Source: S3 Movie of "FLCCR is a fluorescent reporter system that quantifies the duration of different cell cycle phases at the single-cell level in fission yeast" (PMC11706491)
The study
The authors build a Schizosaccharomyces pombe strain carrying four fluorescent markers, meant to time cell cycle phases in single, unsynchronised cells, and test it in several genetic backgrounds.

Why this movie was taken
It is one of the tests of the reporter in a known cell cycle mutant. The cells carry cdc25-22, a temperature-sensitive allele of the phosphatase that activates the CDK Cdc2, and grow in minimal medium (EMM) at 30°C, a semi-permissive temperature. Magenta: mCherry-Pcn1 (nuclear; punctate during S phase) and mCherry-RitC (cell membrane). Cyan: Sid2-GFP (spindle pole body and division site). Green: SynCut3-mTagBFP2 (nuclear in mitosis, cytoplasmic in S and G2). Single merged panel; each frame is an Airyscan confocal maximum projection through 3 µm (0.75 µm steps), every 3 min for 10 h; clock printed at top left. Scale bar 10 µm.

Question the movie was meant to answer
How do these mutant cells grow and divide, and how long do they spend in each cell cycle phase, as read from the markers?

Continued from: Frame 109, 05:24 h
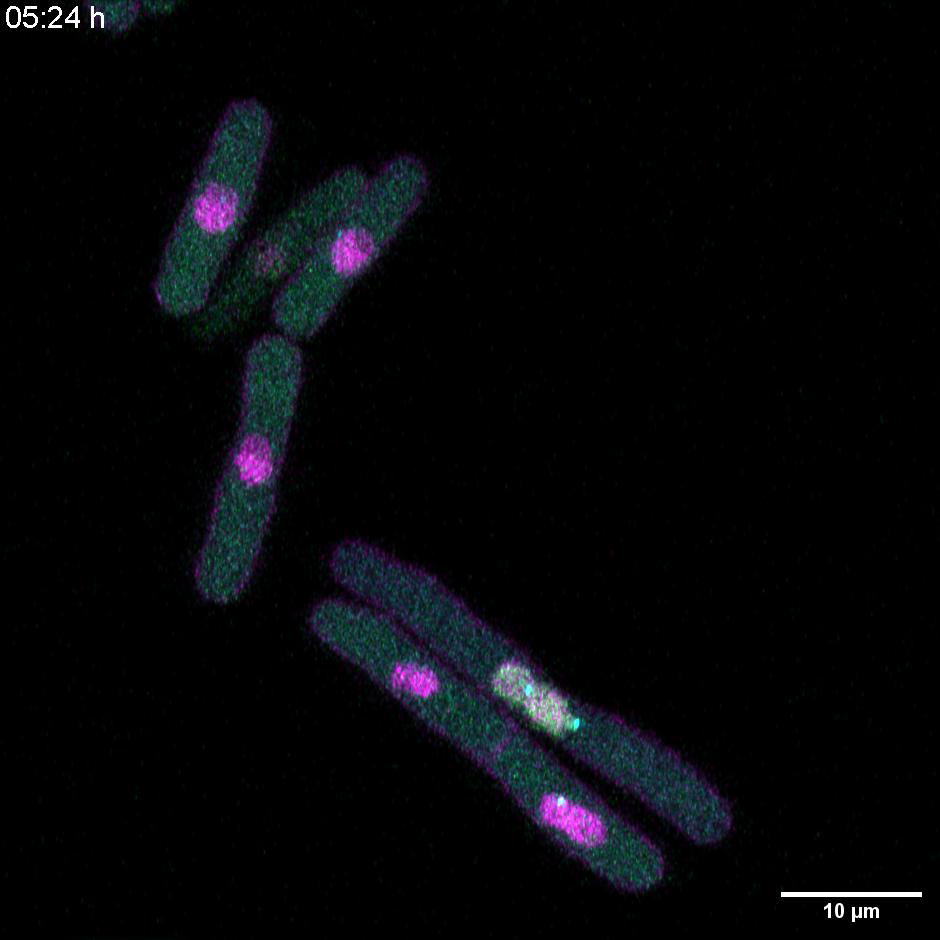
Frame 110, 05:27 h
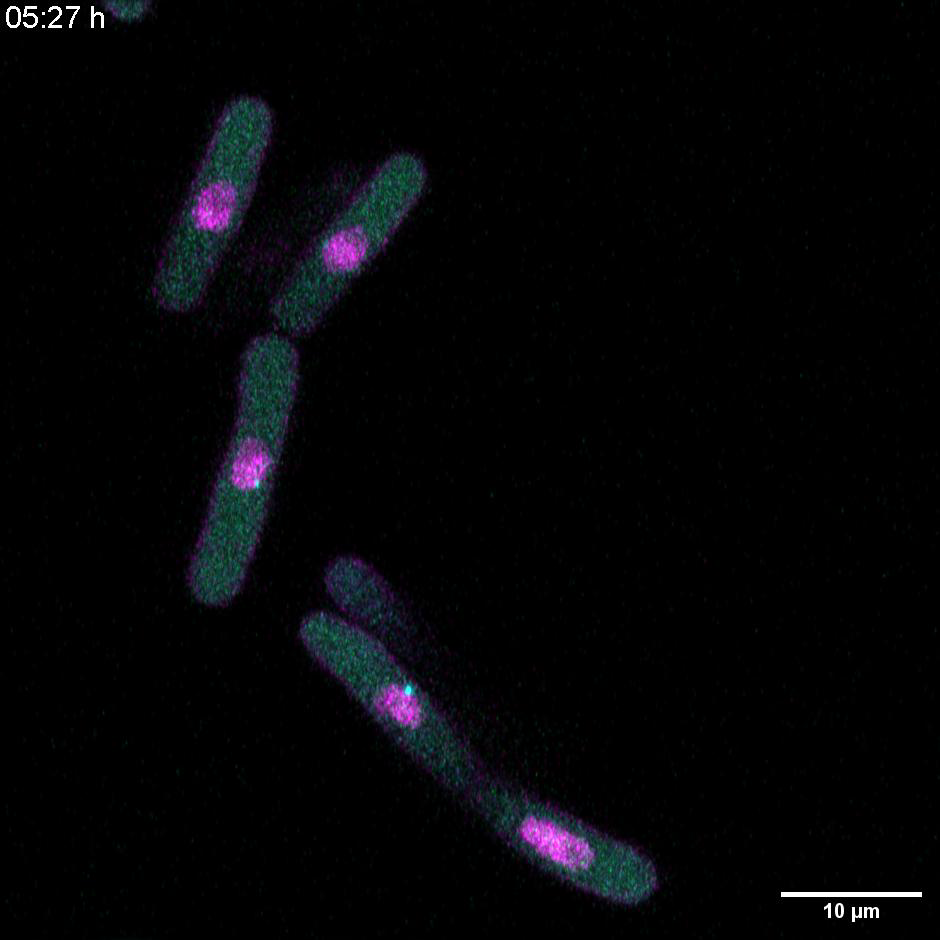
The divided lower cell has begun to separate, about 50 minutes after its mitotic entry and close to the timing of the upper cells, so separation again follows on schedule once Cdc2 has fired. Straight at 05:24, it now bends by roughly 15–20° at the septum, where the RitC outline narrows and dims. The wall there has probably begun to fail unevenly, with the daughters hinging partly in depth; their ends are not yet clearly rounded. SynCut3 is cytoplasmic in both. Their nuclei remain clearly unequal (about 5.5 versus 3.5 µm long) despite the new tilt, further weakening a depth explanation.

The mitotic sister tilts away in the same three minutes, leaving one end in the imaged depth. The hinging pair alongside may have pushed it, though it could have shifted independently. Its vanished nucleus and poles therefore say nothing about anaphase.

The two measurable upper daughters show no clear change from G2; the fourth is nearly out of view again.

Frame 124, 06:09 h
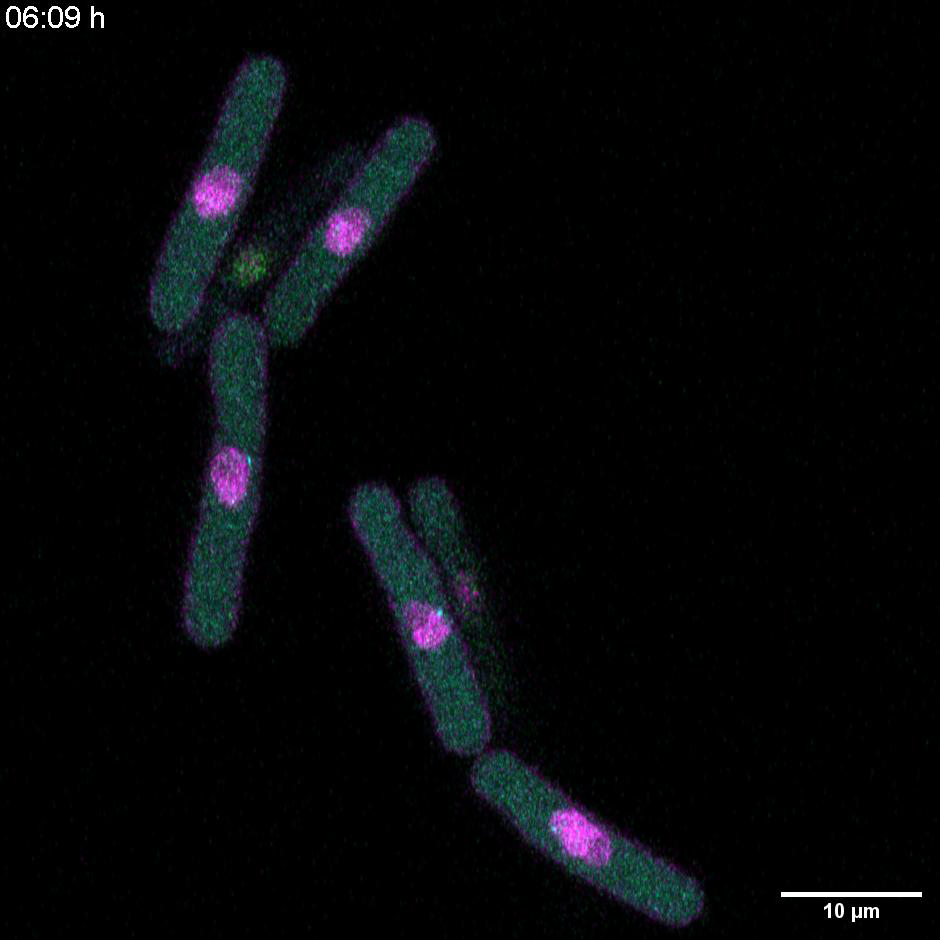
The next generation has reached the Cdc2 threshold: in the mostly out-of-depth upper daughter, SynCut3 becomes nuclear between 06:03 and 06:09, roughly 2 h 20 min after its mother entered mitosis. Its poles cannot be resolved, but a nucleus that showed only Pcn1 now carries strong SynCut3, so this is probably mitotic entry. The three upper daughters in view are still in apparent G2, with cytoplasmic SynCut3, and measure about 18, 20 and 24 µm. They gained 3–4 µm in 42 minutes, near the mothers' rate, although some of one cell's gain comes from levelling out.

The lower pair finishes separating, with a cleft by 05:48 and rounded, hinged ends by 06:03. The nuclear size difference persists, so the smaller nucleus has not caught up.

Their tilted, formerly mitotic neighbour swings partly back. Its nucleus lies only about 8 µm from the visible end, far from the middle of a 34 µm cell, so anaphase has probably occurred; whether a septum formed is hidden.

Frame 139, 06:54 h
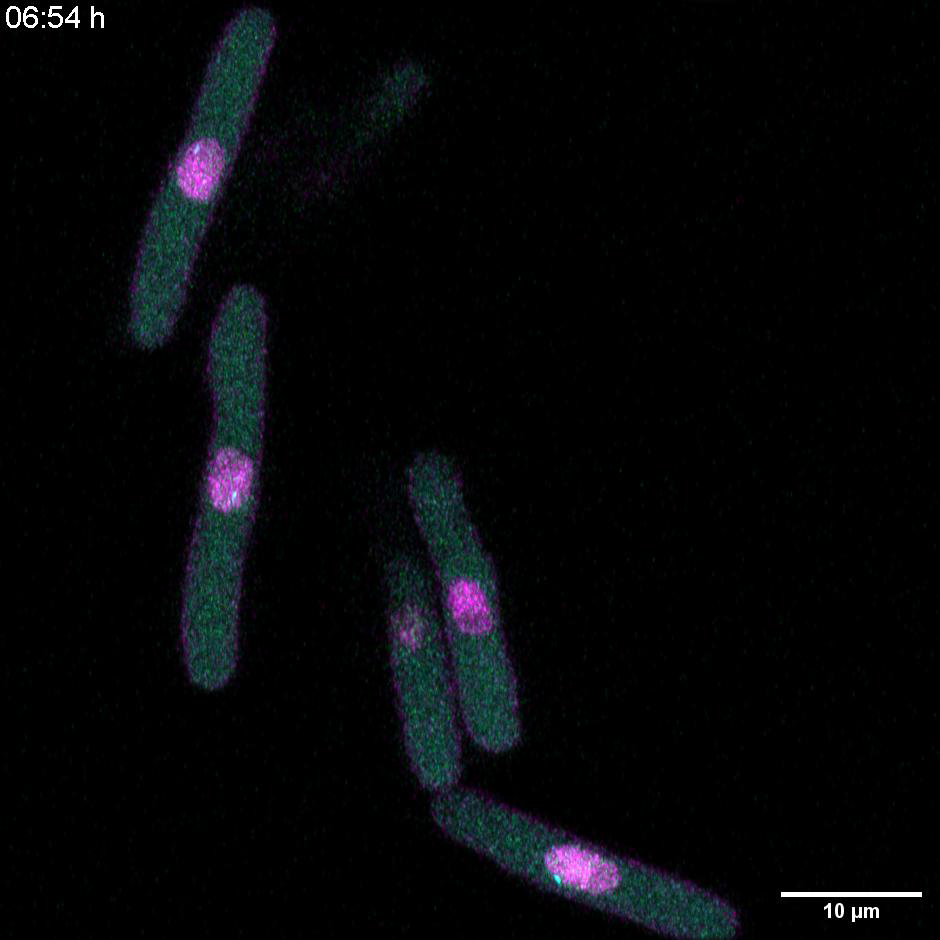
The tilted lower cell is now confirmed to have divided. By 06:18 a complete daughter swings into depth, about 18 µm long, with rounded ends, one Pcn1-filled nucleus, a single Sid2 spot and no strong nuclear SynCut3. That is about half its 34 µm mother, so even the more delayed sister completed a normal division within about an hour of entering mitosis. It has since grown to about 21 µm, resuming tip growth promptly; its sister stays hidden.

The mostly out-of-depth upper daughter goes through anaphase early in this interval, which confirms that it had entered mitosis. Its nucleus is stretched into two lobes at 06:15; at 06:18 one SynCut3-rich nucleus and a second, fainter one lie about 5 µm apart. By 06:39 two faint nuclei sit near opposite ends, roughly 12 µm apart, and SynCut3 is back in the cytoplasm, so mitosis has ended on the usual schedule.

The other upper daughters remain unseptated. The longest has grown from about 24 to 29 µm, and at 3 h 6 min since its mother's entry it has far outlasted that relative's roughly 2 h 20 min. Its nucleus is perhaps slightly paler and its Sid2 spot elongated, possibly approaching mitosis, but such paleness has misled before.

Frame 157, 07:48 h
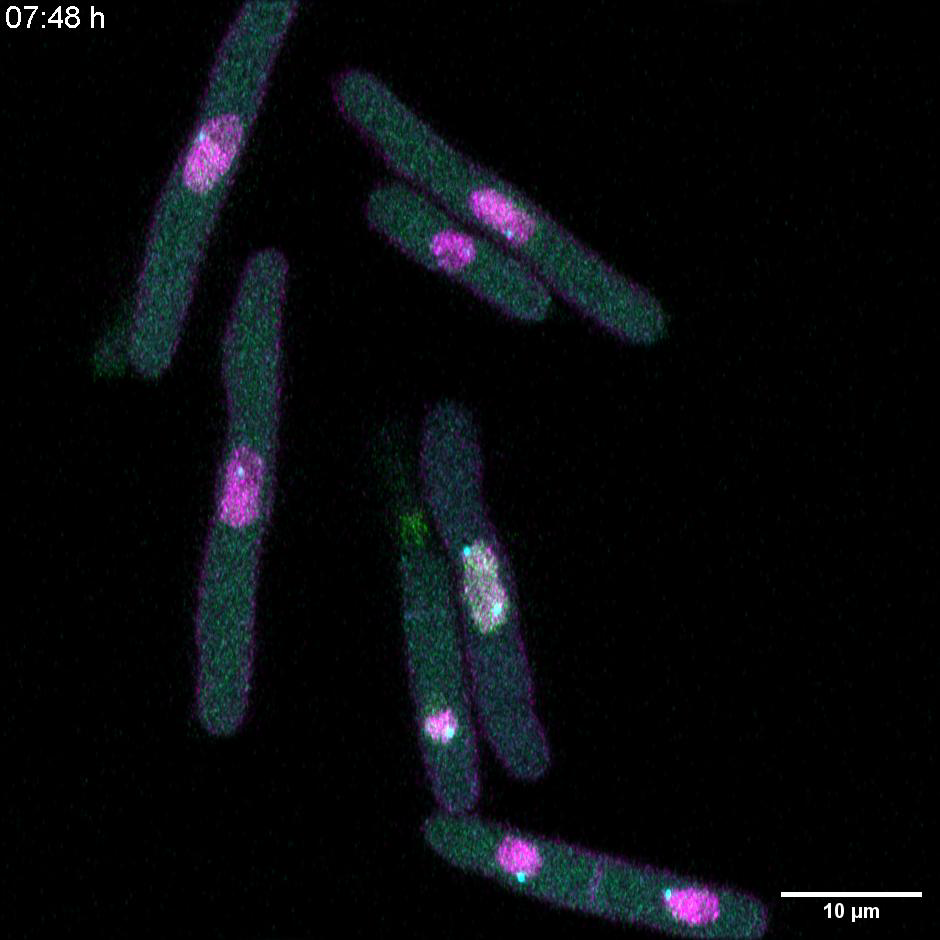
Three cells in the lower cluster have now crossed the Cdc2 threshold within about half an hour, at quite different points in their growth. The lowest goes first at about 23–24 µm: by 07:06 SynCut3 is concentrating in its nucleus and the Sid2-marked pole has split in two, and nuclei have segregated by 07:21. Sid2 crosses mid-cell from 07:27, peaks at 07:30–07:39, then fades, leaving RitC membrane there. Its two nuclei are nearly equal, unlike its mother's. The tilted sister touching it, which inherited the smaller nucleus, follows: SynCut3 is strong in its nucleus by 07:27, two linked nuclear masses are visible at 07:36, and by 07:45 Sid2 marks its division site. One small nucleus lies toward the near end, and a SynCut3-rich patch about 14 µm away is probably the other. Their neighbour enters last, at about 27 µm: SynCut3 gathers from 07:39 and drains from the cytoplasm, with poles now about 4.6 µm apart on an elongating nucleus.

The cell I thought might be approaching mitosis was not: it remains in G2 at about 34 µm, four hours after its mother's entry. Size alone clearly does not set timing.

Two G2-like cells swing into depth, about 29 and 15 µm. Only the shorter plausibly descends from the recent hidden division.

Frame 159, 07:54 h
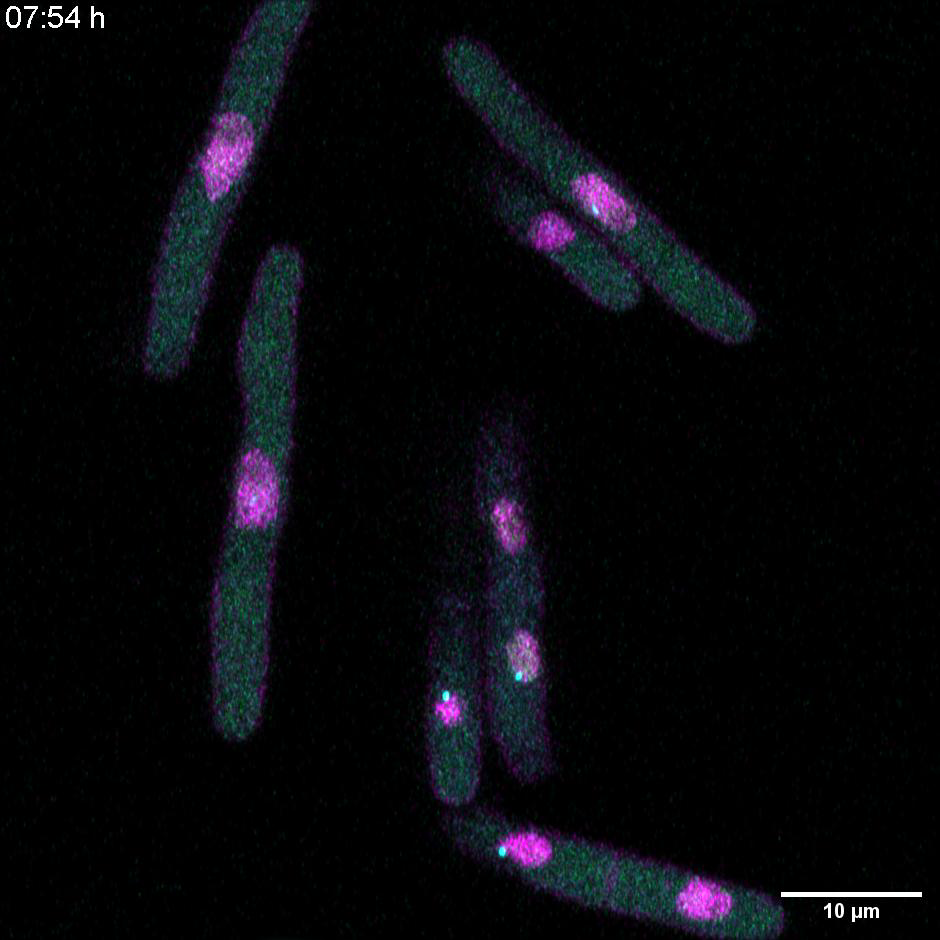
The neighbour that had just entered mitosis runs through anaphase in six minutes, so once Cdc2 fires, even this weakened Cdc25 does not visibly slow chromosome segregation. Its Sid2-marked poles move from 4.6 to about 8 µm apart by 07:51, just over 1 µm per minute, while the closed nucleus stretches into a dumbbell. By 07:54 it has become two nuclei about 9 µm apart. SynCut3 is dimmer but still nuclear, so exit has probably begun; the upper pole is not visible, probably because that end tilts out of depth.

The tilted cell beside it is continuing cytokinesis: its Sid2 division-site band is clear at 07:51 and already fainter at 07:54, though that end is also slipping out of depth. The band sits roughly midway between the nucleus and the earlier distant SynCut3 patch, supporting that patch as the sister nucleus.

The lowest cell keeps its septum 48 minutes after entry, without clear separation. The others remain in apparent G2; the longest, about 35 µm, still has not committed.

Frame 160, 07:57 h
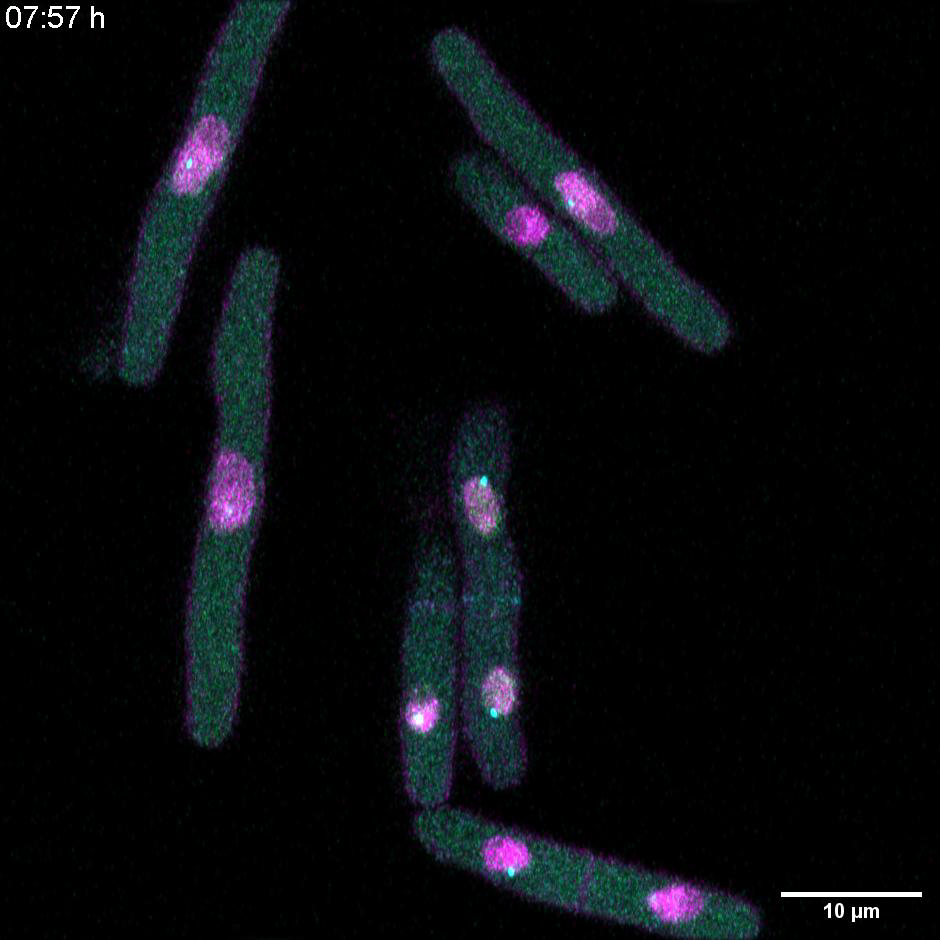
The neighbour is finishing anaphase and starting cytokinesis: its spindle is still lengthening while the septation pathway reaches the division site. Its nuclei are now about 13 µm apart, up from 9 µm, so they are separating at a little over 1 µm per minute. Both Sid2-marked poles are visible, about 16 µm apart, each leading its nucleus outward. Sid2 now crosses mid-cell as a faint line, brightest at the two cell edges, as expected for an actomyosin ring viewed side-on. It lies halfway between the poles, so this division looks symmetric. SynCut3 remains in both nuclei, so Sid2 arrives before SynCut3 has fully left, probably as Cdc2 activity falls. No RitC membrane is clear there yet.

In the tilted cell, Sid2 has weakened at the division site, while the pole, which had faced that site, now overlies the nucleus, probably because the nucleus turned. The lowest cell's septum is sharper but unbent, partly through better focus. The others remain in apparent G2; the longest, still about 35 µm, shows one pole.

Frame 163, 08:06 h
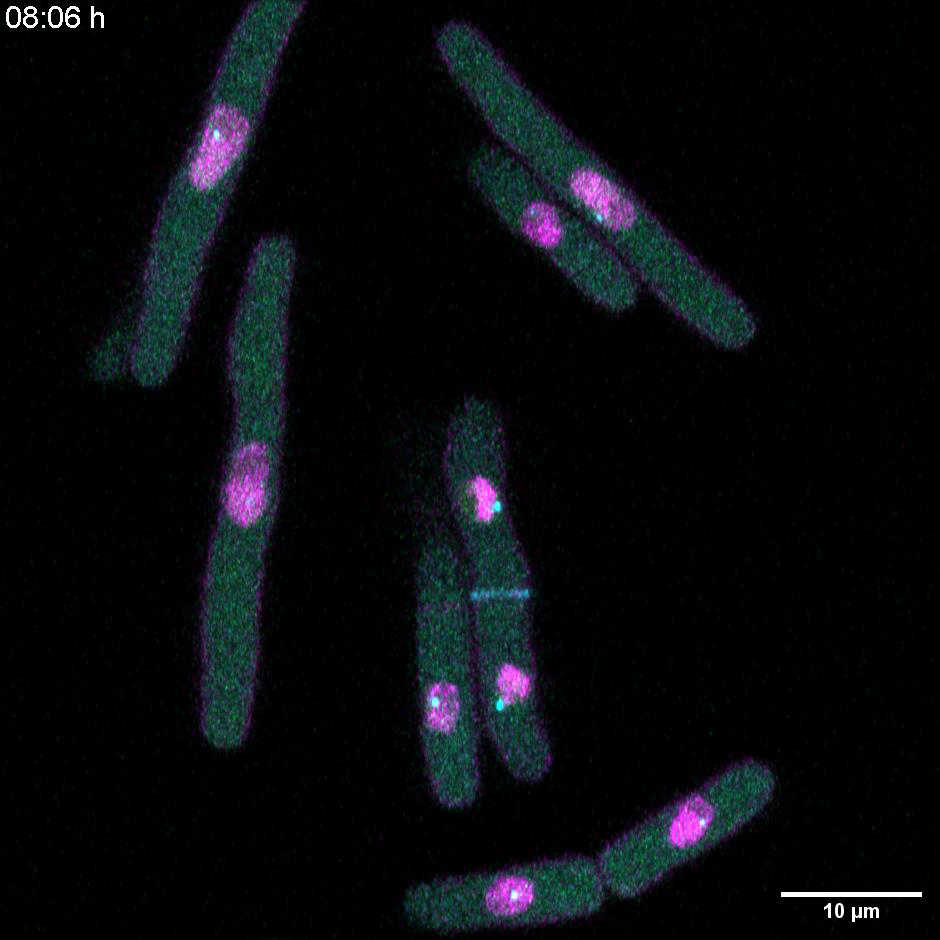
The dividing neighbour has exited mitosis and committed to septation, as falling Cdc2 activity should allow. SynCut3 has largely left both nuclei by 08:03, about 24 minutes after it began gathering there, while Sid2 strengthens from a faint line into a full-width division-site band. The nuclei stay about 13 µm apart and the poles no longer lead them outward, so the spindle has probably disassembled and the nuclei have turned. Pcn1 becomes concentrated in part of each nucleus, consistent with approaching or early S phase, though nucleolar exclusion could contribute and no foci are resolved.

In the tilted cell, Sid2 has left the division site, leaving a faint RitC line, and Pcn1 spreads more evenly through an enlarging nucleus.

The lowest pair first bends at 08:00, roughly 54 minutes after visible entry, and hinges along one edge with rounding ends by 08:06: near-equal daughters of about 14 µm. The longest cell, about 36 µm, remains in apparent G2.

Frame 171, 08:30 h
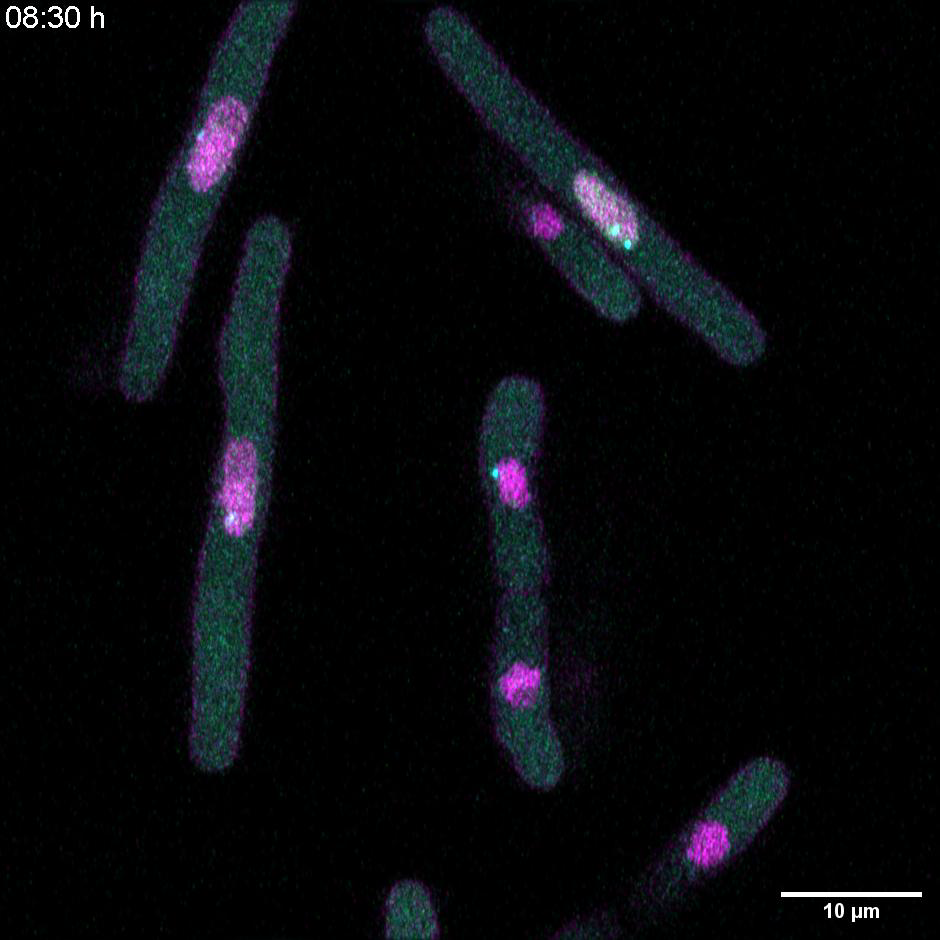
The long cell beside the short one has crossed the Cdc2 threshold at about 34 µm, among the longest entries so far. SynCut3 is stronger in its nucleus by 08:27, and by 08:30 the single Sid2-marked pole has become two, roughly 1.3 µm apart, consistent with a short spindle. Both poles sit near one end of the elongated nucleus, as in the other 34 µm cell, so unequal nuclear partition is a possibility to watch.

The dividing neighbour loses division-site Sid2 by 08:15, leaving RitC membrane. By 08:30 it is notched at the septum, about 51 minutes after entry, so separation keeps its usual delay. Its nuclei are briefly irregular and Pcn1 remains uneven, but the end of S phase is unresolved. The tilted cell has also separated: by 08:21 one daughter, about 15 µm long, has a rounded new end, before tilting from view.

The longest cell, now about 39 µm and 4 h 42 min past its mother's entry, shows no clear SynCut3 import or resolved pole pair, so it probably remains in G2.

